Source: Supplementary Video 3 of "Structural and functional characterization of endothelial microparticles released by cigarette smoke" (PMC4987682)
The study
The authors expose cultured primary human lung microvascular endothelial cells (HLMVEC, from non-smokers) to an aqueous extract of cigarette smoke, at concentrations they had found non-lethal, or to an ambient-air control extract, and study how the cells respond.

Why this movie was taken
It belongs to a set of three time-lapse videos used to look directly at the plasma membrane of living cells during exposure. Cells were transduced overnight with CellLight Plasma Membrane-RFP (BacMam 2.0), a red fluorescent protein carrying the myristoylation/palmitoylation sequence of the kinase Lck; red therefore marks the plasma membrane. Single panel. The video has no descriptive caption; from the order of the matching figure panels it is probably the cell given 2% smoke extract and followed for 30 min, but 5% for 1 h cannot be excluded. No clock is printed and the frame interval is not given; many frames are repeats. A small scale bar near the centre appears to read 1 µm.

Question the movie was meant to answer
What happens to the cell's shape, edges and plasma membrane during the exposure?

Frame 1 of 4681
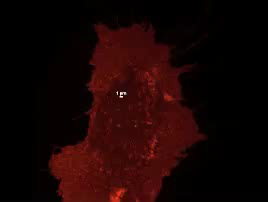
This is a lung microvascular endothelial cell, one of the thin, flat cells that line alveolar capillaries and hold back plasma. An endothelial cell stays spread by balancing actin-driven protrusion and integrin adhesion to the substrate against actomyosin contraction; in a monolayer, cadherin junctions also tie it to its neighbours. The Lck-derived lipid anchor holds RFP on the inner leaflet of the plasma membrane, so the reporter outlines the cell and brightens where membrane folds, stacks or collects in vesicles. The experiment asks whether smoke extract, rich in oxidants and reactive aldehydes, upsets that balance or the membrane itself.

At the start the cell is well attached and widely spread, with a thin, fairly even sheet of labelled membrane reaching broad lobes. Short spikes and a few longer threads fringe its margin; these could be filopodia or retraction fibres, which a single frame cannot separate. The dimmer centre probably overlies the nucleus, and the bright puncta strung beside it are probably endosomal or Golgi membrane carrying the lipidated reporter, although surface folds would look similar. I see no rounding or obvious blebs. No labelled neighbour touches the visible margin, but untransduced cells would be invisible, so I cannot judge junctions.

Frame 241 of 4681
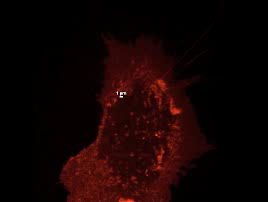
The endothelial cell is still spread and attached. Its lobes, corners and marginal spikes keep nearly the same spacing while the whole outline shifts together, which fits stage drift better than crawling or contraction. What changes, gradually at first and most clearly late in the interval, is how the membrane reporter is distributed. The thin lamella dims, the dark central zone gains a sharper boundary with a bright side wall, and round puncta and perinuclear clusters stand out. The simplest reading is that focus has risen from the basal membrane into the cell body, showing vesicles, probably endosomes, around an unlabelled interior; the clusters brighten by about a third while the lamella loses about a third, so bleaching is not the cause. Thickening of the cell body as actomyosin tension rises, or real internalisation of membrane, could look similar, so I would not yet call this a smoke effect.

The long threads fade by roughly the same fraction as the lamella. They therefore probably lie near the substrate with it, and filopodia or retraction fibres both remain possible, although the base of one seems to run on over the lamella.

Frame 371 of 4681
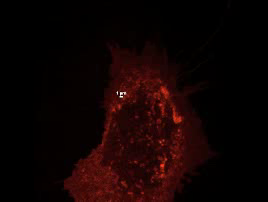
The endothelial cell stays spread and anchored, with lobes, corners and marginal spikes carried along together by continued drift. The left side shifts slightly more than the right tip, but the difference is too small to call contraction, especially as the margins are fading.

The main change is in the membrane above the substrate. The thin lamella dims further, while finely granular label fills in around the upper end of the cell body, where membrane was smoother before. This is probably the sloping dorsal surface, with its small folds, entering the focal plane; thickening of the cell could do the same.

Inside, many small puncta come and go between frames, as expected of vesicles moving through an optical section. A larger round one persists beside the bright side wall, and a ring-like one becomes clear near the upper cluster. A labelled rim around a dim centre suggests large endosomes or macropinosomes rather than surface folds. Without seeing them form at the surface, I cannot say smoke extract has increased uptake.

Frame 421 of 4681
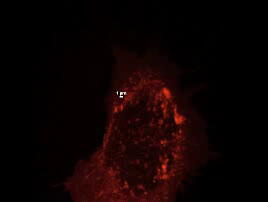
The endothelial cell keeps its spread footprint: the lower lobe, the opposite tip and their spikes shift slightly together, so I see no real contraction. Peripheral label keeps fading, now including the lower lobe, whose brighter granular membrane lies mainly nearer the cell body. Both flanks and the perinuclear clusters stay bright. That fits an optical section still climbing through the cell, because bleaching or general loss of reporter should dim the clusters as well.

The clearest local change is on the right flank, where the hooked membrane accumulation broadens and gains an outward point late in the interval. It is probably a surface fold or small ruffle, either growing or being cut at a new height; it is not a rounded bleb.

One earlier reading needs tempering. The puncta blur and sharpen together, so much of their coming and going reflects image sharpness, not vesicle traffic. The long threads keep fading with the lamella, as expected if both lie low, close to the substrate.

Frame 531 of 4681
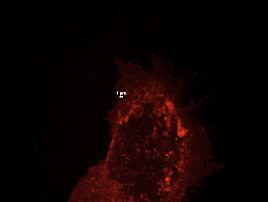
The endothelial cell is holding its spread shape. The upper points, right tip and both flanks shift together by similar amounts, so it is drifting through the field rather than retracting, and the lower lobe is partly cut off only because it is leaving the view.

The thin lamella and its serrated margin return midway, fade again, then reappear at the end along with the faint threads. Membrane lost through shrinkage or shedding would not return so fast, so the focal plane has stopped climbing and now moves up and down.

One labelled ring, a little over 1 µm wide, stays beside the right-hand perinuclear cluster through most of the interval, weakening only at the end. That persistence supports a real large vesicle, probably a macropinosome or enlarged endosome, whose formation I have not seen. The hooked accumulation keeps its outward point without clearly growing, and its tip shows a dim centre when the lamella is in view, suggesting a curled fold or cup. Blebs are still absent.

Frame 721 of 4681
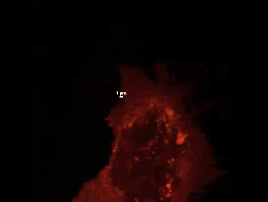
The endothelial cell has begun to work its edge, most clearly at the small marginal corner on its left flank, while its main tips stay anchored. That corner moves outward by roughly 1–2 µm relative to the neighbouring upper point, carries a bright linear rim in the second half of the interval, then a small curl, and ends as a jagged lobe. This is probably an actin-driven lamellipodium whose edge lifts into a ruffle, with membrane seen edge-on looking brighter. Endothelial cells also ruffle spontaneously, so I cannot credit smoke extract.

At the upper lobe the edge goes the other way: the cleft between its two points deepens by about 1 µm as thin sheet withdraws from between them.

The labelled ring near the hooked fold persists until shortly before the end, and a second ring shows beside the lower cluster, so large vesicles are probably part of this cell's membrane system. They vanish only as the lamella returns and the whole image blurs, which points to refocusing rather than fusion or rupture. The hooked fold remains, and I see no blebs or general retraction.

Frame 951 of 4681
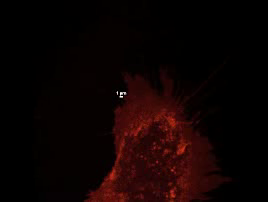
The endothelial cell now extends one part of its edge while giving up another. On the left flank the pointed corner that had pushed out withdraws by 1–2 µm, while the margin on either side of it advances 1–2 µm, leaving a broad, smooth-fronted sheet. The switch is quick and the new front then holds. This is probably Rac- and Arp2/3-driven protrusion spreading sideways along the edge. A thin thread now projects from the new front beyond the old corner's reach, which favours a filopodium, or a fibre previously out of focus, over membrane left by retraction.

At the upper lobe thin sheet withdraws on both sides of the right-hand point, by about 1–2 µm in the cleft and 3 µm or more on its outer side, leaving a narrow finger and fine threads. The tips themselves move only with the drift, so adhesions there probably hold as the edge between them is drawn in.

The hooked fold narrows and sends out a slender extension, fitting an active dorsal fold, though a different focal height could contribute. A bright patch, perhaps another fold, builds where the left flank meets the lower lobe. Puncta look more numerous over the central zone, but sharper images explain much of that. I see no blebs or general retraction.

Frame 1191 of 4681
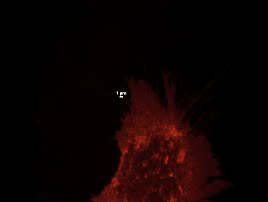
The endothelial cell now gives up thin membrane between points that stay anchored on more of its margin, so its edge becomes more scalloped. The sheet on the left flank starts withdrawing early. By the end its upper half has pulled back roughly 1–2 µm, leaving a small jagged corner lower down and a sloping margin set with fine spikes, probably retraction fibres. The front I described as holding was therefore temporary. More gradually, the cleft between the two upper points deepens by about another 2 µm and the right-hand finger thins. The tips themselves move mainly with the drift. Focus alone would not explain this, because the nearby lamella stays visible. Probably protrusion has stalled and cortical actomyosin tension bows the edge inward between adhesions. The cell body may be starting to follow: the upper perinuclear cluster moves about 1 µm away from the upper lobe beyond the drift.

The hooked fold loses its extension and becomes compact. The upper cluster briefly sends out a pointed process, probably a dorsal ruffle, which then fades. I see no blebs or general rounding, and without a control I cannot blame smoke extract.

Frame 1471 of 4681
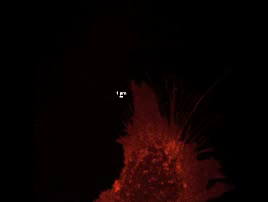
The endothelial cell is now losing thin lamella on several sides, including the right flank, which had been stable. Its smooth margin becomes serrated midway, and notches then open between a few narrow spikes and the more distal lobe; the shoulder above them pulls back roughly 3 µm beyond the drift. The cleft between the upper points deepens a further 3 µm or so, leaving the right-hand finger as little more than a strand, while the left margin gains longer fringing fibres.

The body is withdrawing too, not just the edge: the upper perinuclear cluster draws about 3 µm away from the upper lobe, whose tip moves only about 1 µm with the drift. Membrane recedes here while the main tips hold, and spikes are left where continuous sheet had been, so many are retraction fibres. Probably actomyosin tension is outpacing protrusion while adhesions still resist; weakening of some adhesions would look similar. The retraction is thus becoming general, although the cell has not rounded.

The left-flank patch becomes compact and briefly bulges. Its filled label favours folded membrane, but a small bleb is possible. The hooked fold shrinks. The finer central granularity partly reflects sharper focus. Smoke extract remains an unproven cause.

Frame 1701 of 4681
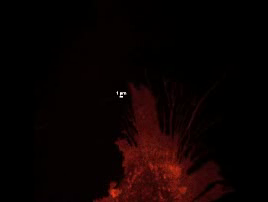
The endothelial cell's contraction speeds up: its body draws back from the upper lobe while the outer attachments mostly hold. The upper and right-hand tips shift by less than 1 µm, yet the upper perinuclear cluster travels about 6 µm away from the upper lobe, nearly twice as far as in the previous interval and fastest toward the end. The margin retreats with it, by about 3 µm in the upper cleft and more on the right shoulder, so refocusing alone cannot explain the movement. Probably Rho/ROCK-driven actomyosin tension is pulling the body inward against surviving adhesions; in cultured endothelial cells Rho is active during edge retractions and brings in myosin 2 with a delay (PMC11378911). A switch to crawling the other way could look similar.

The upper lobe narrows to a strap, the right-hand finger gives way to separate threads, and notches isolate the left corner and right lobe. The longest thread's base follows the retreating margin while its far end largely holds, so it is behaving as an attached retraction fibre. A small knob rises from the left-flank patch late on; a ruffle or bleb is possible. Smoke extract could drive this, but no control is shown.

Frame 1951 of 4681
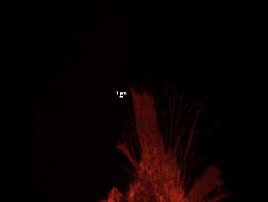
The endothelial cell keeps contracting, its body now pulling steadily away from three outposts that remain attached. The upper strap, left corner and right lobe shift together by only about 1 µm, mostly drift, while the cleft between corner and strap deepens about 4 µm beyond that and the bright perinuclear membrane recedes further still. The left corner changes from a broad shoulder to a thin stalk, and the right lobe stands further from the body. Actomyosin tension is probably drawing in thin sheet wherever adhesion is weak, stretching what remains between body and adhesions.

The longest thread grows shorter in view and late on ends in a kink. Its far attachment may be giving way, as retraction fibres do, though softer focus hides faint tips.

The left-flank patch becomes its own marginal point as the edge beside it withdraws, and its knob broadens without rounding, which favours a fold over a bleb. Persistent tips argue against wholesale detachment; without a control, smoke extract remains only a plausible cause.

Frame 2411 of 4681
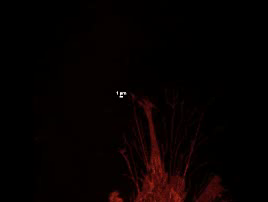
The endothelial cell is converting its last broad upper attachment into cables, by withdrawing thin membrane from between adhesions that still hold. The strap stays broad at first. A slit then opens near its upper left end and runs more than 10 µm toward the body, freeing a long thread along the old margin and leaving a strand about 1–2 µm wide on a frayed foot. The left corner's stalk likewise thins to a fibre ending in a small foot. Probably sustained actomyosin tension draws in membrane wherever adhesion has failed; adhesion weakening alone could open the slit but would not readily pull the body inward.

The body does move inward: its right shoulder recedes about 4 µm beyond the roughly 2 µm drift shared by most tips. Streaked label at the strand's base probably marks folds gathered along the pull.

The longest thread still reaches its distant anchorage, so I was wrong to suspect it was detaching. Spherical blebs remain absent.

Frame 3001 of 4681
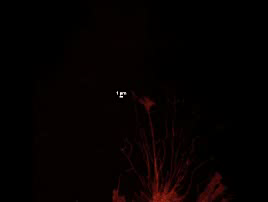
The endothelial cell has reduced its last broad upper attachment to a tether, and its body is now joined to that side only by a fan of threads. The strap thins from its base, fastest early, until it is under 1 µm wide, while its frayed foot barely moves. The adhesions there evidently still resist the pull, probably actomyosin tension, as membrane and cytoplasm drain inward.

The withdrawal is not continuous. The right shoulder first swells outward by 1–2 µm as a rounded sheet, then falls back about 5 µm, leaving fine fibres. That origin favours a brief lamellipodium over a bleb, so protrusion is not simply stalled, as I suggested; it fails to hold, perhaps because new adhesions do not mature.

The longest right-hand thread loses roughly its outer 10 µm early, probably because its far anchor released, although fading below detection would look similar. Its stout inner part then shortens toward the body behind a bead of membrane, while a faint thread still runs on to the new end point. The right lobe splits into two fingers. Smoke extract remains a plausible but unproven cause.

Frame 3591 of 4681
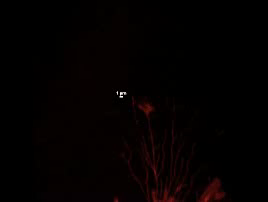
The endothelial cell keeps withdrawing its body, leaving membrane on the upper side almost entirely as long, thin fibres. Its bright front recedes a few micrometres toward the edge of view, only about 1 µm of which is drift shared by the foot and right lobe. The tether loses its thick base early and becomes an even thread, while its foot stays in place, so that adhesion still outlasts the pull, probably from actomyosin.

Late on, the tether and a fibre on its left meet in a Y above the body. Membrane tethers are known to coalesce when their bases come together, which lowers membrane energy, although simple overlap could look similar.

A right-hand fibre thickens briefly, then thins but still reaches the point where it ended before, so some attachment there persists. The right lobe's split becomes indistinct. Generally dimmer fibres may reflect focus or bleaching. I see no blebs, though most of the body is out of view.

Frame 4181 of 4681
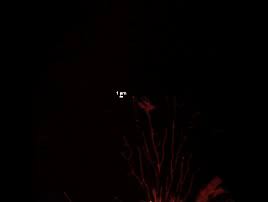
The endothelial cell is drawing the last of its thin membrane inward and simplifying the fibres left behind. Little sheet remains in view: the bright body front on the right of the fan sinks toward the edge of view, and a small patch of membrane far to the left gives way to a faint thread. The tether's foot and the right lobe barely move, so these outer adhesions still outlast the pull, probably from actomyosin.

The tether, still joined to the fibre on its left, now also joins one on its right, most clearly from mid-interval, and bends about 1 µm toward it. Late on, this right-hand junction moves outward, away from the body, by roughly 2 µm, so the two fibres come to share a longer stem. Two fibres farther left also come to converge. Bending and a junction that travels along the pair fit coalesced membrane tubes zipping together and make simple overlap less likely. Probably bases slide together as the margin shrinks.

A small bead on a right-hand fibre keeps its place whenever the image is sharp, so I see no transport along it. The right lobe's two fingers are distinct again, so focus probably hid the split. Smoke extract remains unproven as the cause.

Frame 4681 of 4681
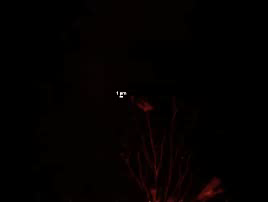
The endothelial cell ends the movie still tethered rather than detached, and little changes now except where fibres share load. The tether's foot and the right lobe keep their places to within about 1 µm, so those outer adhesions survive to the end. The tether stays joined to the fibres on both its sides. Its junction with the right-hand partner shuttles by about 1 µm, toward the body, back out, and toward the body again near the end, without a clear lasting slide. A junction that persists while it moves still favours coalesced membrane, and this wavering suggests that tension in the branches is close to balance rather than that the body steadily reels the stem in. The right lobe narrows, though the softer last image may hide its thin edges and the faintest fibres.

Overall, this cell lost its lamella, drew its body inward and left retraction fibres, without clear blebbing. In a monolayer such withdrawal could open gaps between cells. Smoke extract is a plausible trigger, but this movie shows no control.

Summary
This lung endothelial cell stays flat by balancing actin-driven protrusion and substrate adhesion against actomyosin tension; the Lck-anchored RFP reports where its membrane goes. No clock is shown, so times are frame numbers. At frame 1 the cell is broadly spread. Until about frame 530 it mostly drifts while focus first rises, then moves up and down, exposing internal vesicles and perinuclear clusters. Between about 530 and 950 its left flank protrudes and ruffles locally, while thin sheet is already withdrawing around one point of the upper lobe. From about 950 to 1471 the lamella withdraws between persistent tips on several sides, leaving spikes and threads. The body follows: its upper cluster draws away from the upper lobe by about 1 µm between 951 and 1191, 3 µm by 1471 and 6 µm more by 1701, while outer adhesions hold. The upper lobe narrows to a strap, splits by 2411, and becomes a thin tether by 3001. By 4681 the visible upper side is a fan of joined fibres, with the tether's foot and right lobe still attached. Probably contraction outpaced protrusion and adhesion; neither myosin activity nor adhesion was labelled.

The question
The movie answers partly. The cell changes from a broad sheet to a retracted body tethered by fibres, gradually and then faster. Its edge goes from lobed with short spikes (frame 1), to scalloped with retraction fibres (1471), to cables and feet (2411), to a branching fan (4681). The membrane is drawn inward and folded, without clear spherical blebs or visible rupture, although reporter continuity cannot exclude small leaks. Brighter vesicles at 531 mainly reflect focus, so increased uptake is unproven. Smoke extract is a plausible cause, but this movie has no control or pre-exposure period, the dose is uncertain, only one cell is shown, and its body largely leaves view. In the two companion movies, whose treatments I cannot assign, the main cells also remodel their edges but keep far more of their sheet.

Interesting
First, fibres meet at persistent Y-junctions late on (3591–4681). One junction moves outward by about 2 µm before 4181 and then shuttles by about 1 µm. Membrane tubes may be zipping together under tension as their bases converge. I am moderately confident of the joining, less of the mechanism. Fast three-dimensional imaging with an actin marker, plus laser cutting of one branch, would test it.

Second, a few feet and the right lobe outlast nearly all the sheet (1471–4681). Adhesions may differ in strength, and the fibres could guide respreading. Persistence is clear; the cause is a guess. Paxillin imaging, traction microscopy, ROCK inhibition and washout would separate contraction from adhesion loss.

Third, labelled rings over 1 µm wide persist near the nucleus (about 370–720). They could be macropinosomes or enlarged endosomes. I am fairly confident they are vesicles, but not that smoke induces them; cells in both companion movies already carry many bright vesicle-like bodies in their first frames. Fluorescent dextran uptake and Rab5 or Rab7 markers, compared with air extract, would decide.

